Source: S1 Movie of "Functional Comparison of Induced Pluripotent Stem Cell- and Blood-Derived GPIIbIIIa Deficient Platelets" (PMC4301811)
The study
The authors made human induced pluripotent stem cells (hiPSCs) from T-lymphocytes of a patient with Glanzmann thrombasthenia, a bleeding disorder affecting the fibrinogen receptor GPIIbIIIa, and of a healthy control. They differentiated them into megakaryocytes and platelets and compared these side by side with peripheral blood platelets.

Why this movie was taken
It is one of a set filming control and patient platelets from both sources on fibrinogen-coated wells. This one shows a platelet derived from the healthy control hiPSCs, from culture supernatant collected on days 24 to 30, in the presence of the agonists ADP and thromboxane A2. It is a single panel of label-free differential interference contrast microscopy (40× objective); grey levels show relief and edges, not a marker. The first image was taken after 1 min and later ones every minute; the file has 6 frames, with no printed clock. Scale bar 10 µm.

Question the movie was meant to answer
What do the shape and edge of a control hiPSC-derived platelet do over time on fibrinogen in the presence of agonists?

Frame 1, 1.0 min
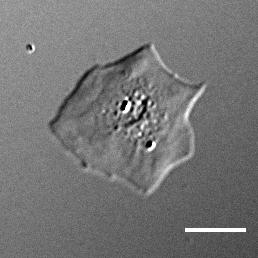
This cell is a platelet-like fragment, shed by megakaryocytes grown from healthy-donor hiPSCs, lying on immobilised fibrinogen. Its key receptor is the integrin GPIIbIIIa, which is lacking or defective in Glanzmann thrombasthenia. In blood platelets, ADP (through P2Y1 and P2Y12) and thromboxane A2 (through its TP receptor) drive calcium and Rap1 signalling, so that talin and kindlin switch the integrin to its high-affinity form. Bound integrin then signals back through Src-family kinases and Syk to Rac and Arp2/3, which build actin lamellipodia, while RhoA and myosin II pull inward. The movie asks whether control hiPSC-derived platelets can run this program and how their edge behaves.

The platelet is already adherent and extensively spread: a thin, nearly smooth sheet surrounds a thicker centre packed with refractile granules or vacuoles, which this contrast cannot tell apart. Pointed corners joined by straight or inward-curving edges suggest firm anchorage at the corners with tension between them, and the faint radial ridges are probably actin bundles or membrane folds. It covers about 440 µm² and is roughly 25 µm across, whereas ADP-treated blood platelets on adhesive proteins spread to about 10–60 µm² (PMC5882949). Culture origin alone need not explain this, since other iPSC platelets were close to blood platelets in size (PMC4235139), so it may be a preplatelet or larger megakaryocyte fragment. A single frame cannot show whether the edge is still advancing.

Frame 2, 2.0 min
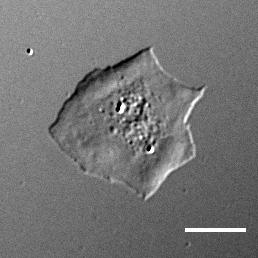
The platelet holds its spread area while remodelling its edge and interior, which suggests that extension and contraction are roughly balanced. Once the shared drift of cell and field is discounted, the main corners stay within about half a micrometre of their places, supporting the idea that they are anchored, probably by integrin bound to fibrinogen.

Between anchors the margin is less fixed. One rounded lobe pushes its outermost edge about 0.4 µm outward and looks more sharply cornered. An advancing tip points to local, probably actin-driven, protrusion rather than to tension alone, and slightly sharper focus may add to the crispness. The opposite margin, running between the upper-left shoulder and the top corner, has become jagged, with a ridge of thicker sheet just inside it that was absent a minute earlier. It is probably a newly formed ruffle or fold.

In the centre, the dark curved cleft has partly broken up and the granules or vacuoles have rearranged: one large refractile body moved nearly 1 µm outward while another stayed put. The granular core has not drawn inward, and granule release cannot be judged here.

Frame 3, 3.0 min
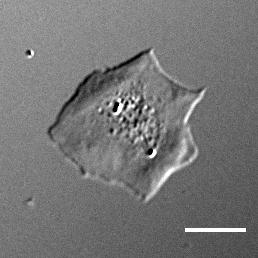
The platelet keeps its footprint but redistributes its thickness, so it seems to be remodelling within its anchors rather than still spreading. Apart from the lobe described next, the main corners again move little beyond the field's drift.

The lobe advances roughly another 0.4 µm, and its tip now forms a rounded nose. Two advances in successive minutes make this the one part of the margin with clear net protrusion so far. A new ridge inside it, continuous with the neighbouring taut edge, separates the thin rim from the thicker body. The rim is probably a small actin-driven protrusion, with the ridge either a ruffle or the edge of cytoplasm pulled back by contraction.

On the opposite side, the jagged double edge has become smoother without advancing. The ridge that lay against it has broadened and moved inward and along the edge toward the far-left corner, leaving a shallow step behind the margin. This fits a ruffle or fold travelling through the sheet rather than one that simply flattened.

The two largest refractile bodies have moved about 0.8 µm farther apart and the smaller ones look more separate. The core may therefore be flattening, although focus could contribute; it shows no inward collapse.

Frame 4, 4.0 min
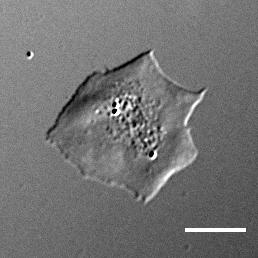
The platelet passes a ridge of thickness sideways through its thin sheet while the outline stays almost still. The ridge that arose inside the upper-left margin has moved on by about 2–3 µm, inward and toward the far-left corner, as a clear raised band. A fold sliding under changing tension or a travelling actin-rich ruffle could both do this; only an actin label would separate them.

Most corners move only with the field's drift, but the far-left corner, toward which the ridge is heading, shifts about 0.5 µm along the margin, either a small extension or a change in its grip. The lobe neither advances nor retreats. Its tip looks slightly more pointed, partly because focus is crisper, and the ridge inside it has flattened into a continuous slope, so that ridge was a transient ruffle or a cytoplasmic boundary that has since refilled. The lower-left margin carries tiny bumps without clear net advance, perhaps small ruffles.

In the core, one elongated refractile body now resolves as two touching bodies, more likely neighbours shifting or sharper focus than a division. Granules toward the upper right have lost about a third of their contrast although the cell's edges remain crisp, so general blur is not the reason; they may have moved or shifted in depth. Secretion cannot be inferred. The core still has not drawn together.

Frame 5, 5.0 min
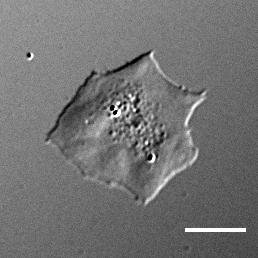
The platelet keeps its anchored, spread form while the ridge keeps travelling through its sheet. The ridge has moved roughly another 2 µm and now lies deeper inside, closer to the far-left corner, which itself shifts a further 0.5 µm along the margin. The two may be linked by tension, but their timing alone does not show it. A small granule at the core's left border lies about 2 µm farther out, if it is the same one, in the direction the ridge is moving, so it may be carried along.

The top and bottom corners stay put. The right-hand tip turns blunt because the edge just below it bulges about 0.3 µm outward while the tip itself holds, which looks like a small local protrusion rather than a lost grip. Small beads appear on the inward-curving edge beside it, perhaps tiny ruffles. The upper-left shoulder sharpens into a corner as it pushes out about half a micrometre and the edge beside it becomes notched, consistent with protrusion next to a tensed stretch.

The flexible lobe has a rounder tip and a narrower bright rim but no clear further advance. The beads near the far-left corner have smoothed out, so they were short-lived, while one near the bottom corner remains. Other broad ridges now run toward several margins, probably tension folds or actin bundles.

In the core, the two touching refractile bodies have turned about each other and remain separate, favouring neighbours shifting over a division. The granules still show no central gathering.

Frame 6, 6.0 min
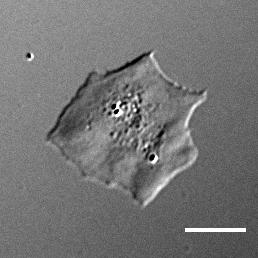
The platelet ends the movie still broadly spread and anchored, with folds shifting inside it rather than any overall advance or retraction. The travelling ridge has weakened and its shadowed flank now lies close behind the far-left corner, so over successive minutes it has crossed most of the sheet along that side. The far-left corner has come back about 0.4 µm, so its displacement was partly reversible.

The top corner stays put. The right-hand tip is blunter still, as the edge below it has bulged a little farther, and the inward-curving edge beside it remains beaded. The bottom corner shifts roughly 0.5 µm, and a sharper step now runs inward from it, probably a fold along a line of pull. The upper-left shoulder keeps its notch. The lobe stays at its extended position with a more evenly rounded tip and a broader, softer slope behind its rim, so its early advance has been held.

In the core, granules on the right side are harder to see where an oblique dark cleft or fold now borders them. Thinning, rearrangement or focus could explain this, so it does not demonstrate secretion. The paired refractile bodies remain together, and the granules have not gathered centrally.

Over these minutes, then, this control platelet keeps a stable footprint with a locally mobile edge. That fits working integrin adhesion, although this movie alone cannot show GPIIbIIIa or agonist dependence.

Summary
A control platelet on fibrinogen balances adhesion, actin-driven protrusion and contraction. In blood platelets, ADP and thromboxane A2 activate GPIIbIIIa; the bound integrin then signals to actin through Rac and Arp2/3, while myosin II pulls inward. Here the cell was already spread to about 440 µm², roughly 25 µm across, at 1 min, with taut edges between pointed corners, so its initial spreading was missed. Through 6 min its area changed by no more than about 2–3%. One flexible lobe advanced about 0.8 µm by 3 min and then held, while its tip changed shape. The far-left corner slid more than 1 µm by 5 min and came partly back, and the right tip grew blunt from 5 min as the edge below it bulged. The largest movement was internal: a ridge appeared inside the upper-left margin at 2 min and travelled toward the far-left corner at about 2–3 µm per minute. Meanwhile the granular core loosened rather than gathering. Anchored corners with locally balanced protrusion and tension probably explain this, but neither actin nor integrin was imaged.

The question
The platelet stays broadly spread and polygonal, while its edge remodels locally by about a micrometre. It neither advances overall nor rounds up. The 1 and 6 min frames show the persistent outline; 1 to 3 min show the lobe advancing, 4 to 6 min the far-left corner shifting and returning, and 5 to 6 min the right tip blunting and the edge beside it becoming beaded.

The movie answers the question partly. Shape and edge behaviour after spreading are clear for this one cell. The onset of spreading, longer-term stability and any motion faster than the one-minute interval are not. In the companion movies another control hiPSC-derived cell holds a similar angular outline (S3), one keeps many filopodia (S2), and control blood platelets go from compact to spread within a few frames (S4). The patient hiPSC-derived platelet (S5) also stays spread, with a rounder, ruffled margin. Staying spread therefore does not by itself prove GPIIbIIIa function, and agonist dependence needs a no-agonist comparison and more cells.

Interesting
A ridge of thickness crosses the sheet while the outline barely moves. Its travel is clear across five frames; whether it is an actin wave, a ruffle or a fold sliding under tension is not. The far-left corner shifts as it approaches, which may be coincidence. Imaging every few seconds with LifeAct and an adhesion marker, with Arp2/3 or myosin inhibitors, would test it.

The granular core disperses. Its two most prominent refractile landmarks, one of which later resolves as a pair, move from about 7.7 µm apart at 1 min to 9.8 µm at 4 min, then only slightly farther. Spreading blood platelets often gather granules centrally, so this could mean core flattening or weak centralisation. The separation is fairly certain, its cause is not. Granule and tubulin labels with z-stacks, plus a secretion reporter, would test it.

The cell is unusually large: spread blood platelets measured elsewhere covered about 10–60 µm² (PMC5882949), and other iPSC platelets were near blood-platelet size (PMC4235139). It may be a preplatelet or a megakaryocyte fragment. Its size is certain, its identity is not. A DNA dye, CD41/CD42b staining and marginal tubulin imaging would help, as would size measurements across many cells.

